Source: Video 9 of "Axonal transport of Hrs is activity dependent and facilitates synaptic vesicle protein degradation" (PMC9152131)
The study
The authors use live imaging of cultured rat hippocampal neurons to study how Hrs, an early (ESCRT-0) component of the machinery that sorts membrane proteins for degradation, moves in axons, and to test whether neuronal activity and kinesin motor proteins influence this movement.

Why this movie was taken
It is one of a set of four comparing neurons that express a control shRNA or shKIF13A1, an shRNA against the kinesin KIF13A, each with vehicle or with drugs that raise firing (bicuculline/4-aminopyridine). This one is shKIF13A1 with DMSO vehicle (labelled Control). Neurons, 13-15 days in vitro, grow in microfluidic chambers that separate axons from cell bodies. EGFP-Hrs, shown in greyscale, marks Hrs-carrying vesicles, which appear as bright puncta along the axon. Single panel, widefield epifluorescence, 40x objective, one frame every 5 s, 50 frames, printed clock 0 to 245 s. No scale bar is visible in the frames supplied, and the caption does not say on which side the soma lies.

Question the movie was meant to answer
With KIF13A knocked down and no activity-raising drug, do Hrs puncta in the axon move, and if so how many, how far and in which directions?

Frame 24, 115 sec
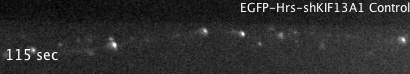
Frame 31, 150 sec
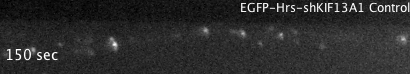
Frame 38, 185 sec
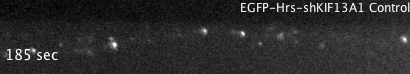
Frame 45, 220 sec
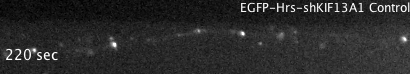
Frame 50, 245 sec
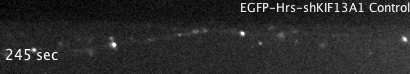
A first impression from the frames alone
A long-parked Hrs punctum comes apart: one part stays at the site, another creeps away in one direction. Seen: this punctum was the steadiest in the movie for about 200 s. It then shifts, dims and elongates at 205-215 s. Its leading peak moves roughly 1.5 widths by 220 s, pauses, and reaches about 2.5 widths by 245 s, while weak signal remains at the old site. The other bright puncta stay compact, so global defocus does not explain it. Known: Hrs sits on early endosomes, which can cluster, divide or be pulled by motors. Inference: an anchored endosome cluster may release a member, or a carrier may divide under slow pulling. This would make the mobile unit a fragment of a parked depot, so counting only whole-punctum runs would miss it. It occurs at baseline with KIF13A knocked down, so if it is transport, dynein, another kinesin or residual KIF13A could drive it.

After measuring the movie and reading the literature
A parked Hrs spot stretches and comes apart
In one nerve fibre, a bright Hrs-tagged spot that had sat still for about 200 seconds stretched along the fibre, with most of its remaining light shifting about 1.5 micrometres one way and a dim remnant staying behind; three other spots in two control movies also lost their compact shape, without a clear split-and-leave.

The tests that would settle the mechanism (a z-stack, faster imaging, a second endosome marker, motor inhibition) cannot be run on these files. What follows is one clear event, its controls and a count.

Hrs sits on early endosomes, and most bright Hrs puncta in this axon stay put. One of them, the left member of the central pair, held its place within about a pixel until frame 41. Its brightest point then shifted left by about 6 pixels over frames 41-45, roughly 1.5 micrometres, and paused. A further step to about 2.3 micrometres rests on the last frame alone. A dimmer peak stayed at the old site in frames 44 and 46-50.

The change is real. The punctum became 2 to 5 times longer along the axon than across it, after never exceeding 1.34 before frame 43, while its width barely changed. Defocus leaves it nearly round. Flanking landmarks moved at most 0.2 pixel and neighbours did not stretch. Local light fell 19-27% while neighbours were steady.

The first reader's wording needs adjusting: the larger part moves and disperses, the smaller part stays. A loosening endosome cluster, a dividing endosome, or a hidden spot uncovered all fit. Loss of Hrs from the membrane may add to it.

I followed 36 seeded puncta in six movies. The full pattern, part staying and part leaving, occurs in 1 of 36. Loss of compact form also occurs in V8, shCtrl with Bic/4AP, where a saturated spot fades to a smear in place between frames 41 and 50, and doubtfully in two dim RFP-Hrs puncta of V1, where bleaching contributes. The V8 spot loses more than half its tight-box light with no leaving part, which counts against a general "release of a fragment". In V7 a compact spot steps off a blob, but both were visible before. The rule was set after seeing the event and made one tracking error, so no rate is claimed. Because control axons show related behaviour, and the knockdown leaves about half of KIF13A, no motor can be named.

The paper plots the event in Fig 6B without comment; Fig 2C has a branch-like trace; Fig S8 has no splitting class. Its scoring treats each punctum as one object and anything under 4 micrometres as stationary, so this event would not be counted. The nearest known report is BACE1 vesicles emerging from stationary axonal structures. For Hrs I found no description in ten searches. I rate it a new case of a known kind.

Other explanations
1. Focus, drift or axon tilt (<5% for the main event). For: focus swings in this and other movies. Against: defocus keeps the punctum nearly round; landmarks 179 and 233 move <=0.2 px; other puncta stay sharp. No z-stack exists, so a very local tilt is not fully excluded.
2. The whole punctum moves and uncovers a faint separate spot always beneath it (~25%, overlaps the cluster reading). For: neighbour B and the V7 blob have dim companions. Against: the moving part itself dims, elongates and forms lobes.
3. Release of Hrs from the membrane as the main cause (~20%, raised after the V8 count). For: peak halves, 19-27% of light lost; the V8 punctum fades in place. Haze at x=208-230 is 7.7 in frames 44-50 against 5.2 in 36-41, but was also 7.7 in the sharp frames 1-10. Against: discrete lobes moving one way.
4. A separate carrier passes through (<5%). No incoming track and the original peak disappears.
5. Bleaching (<2% here; likely contributes in V1). Neighbours lose no comparable light.

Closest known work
PMC4031619 (opened in passages), nearest: BACE1-YFP in cultured hippocampal axons; the Fig 4C legend notes anterograde vesicles 'emerging from the stationary larger vesicular structure'. Same: a mobile part leaves a parked structure in an axon. Left as new: the cargo is Hrs, and the parked body itself elongates and disperses.
PMC9152131 (source, opened): same movie and kymograph, event plotted but unremarked.
PMC4071412 (review, opened in passages): motor forces, membrane tension and endosome fission; not axonal Hrs.
PMC9845747 (review, opened in passages): endosome fission, fusion and motor models.
PMC6385319 (opened in passages): axonal Rab5/APPL1 endosomes from stationary to processive; no splitting in passages returned.
PMC4021352 (abstract only): motors give longitudinal tension for fission. PMC5412567 (abstract only): endosomal tubule fission, including in neurons.

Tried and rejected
Two-Gaussian fitting through the movie: wins in nearly every frame because of asymmetric blur and haze, so only the frame-50 fit and residual position are used. A wide flux box was contaminated by background and rose with defocus. Rise in haze as proof of cytosolic release: same haze in frames 1-10. Plain maximum projections were spoiled by printed labels. From the straightened kymographs alone I first judged V8 to have no comparable event; the systematic count and frame view showed that was wrong. The count itself has flaws: seeds hand-picked, rule set after the event, one tracking error, one Rab5 hit uninspected, and the rule flags neighbour L for 8 frames as >=1.8 although it stays compact in the last frames. V7 two-component fits swap solutions in some early frames through saturation.

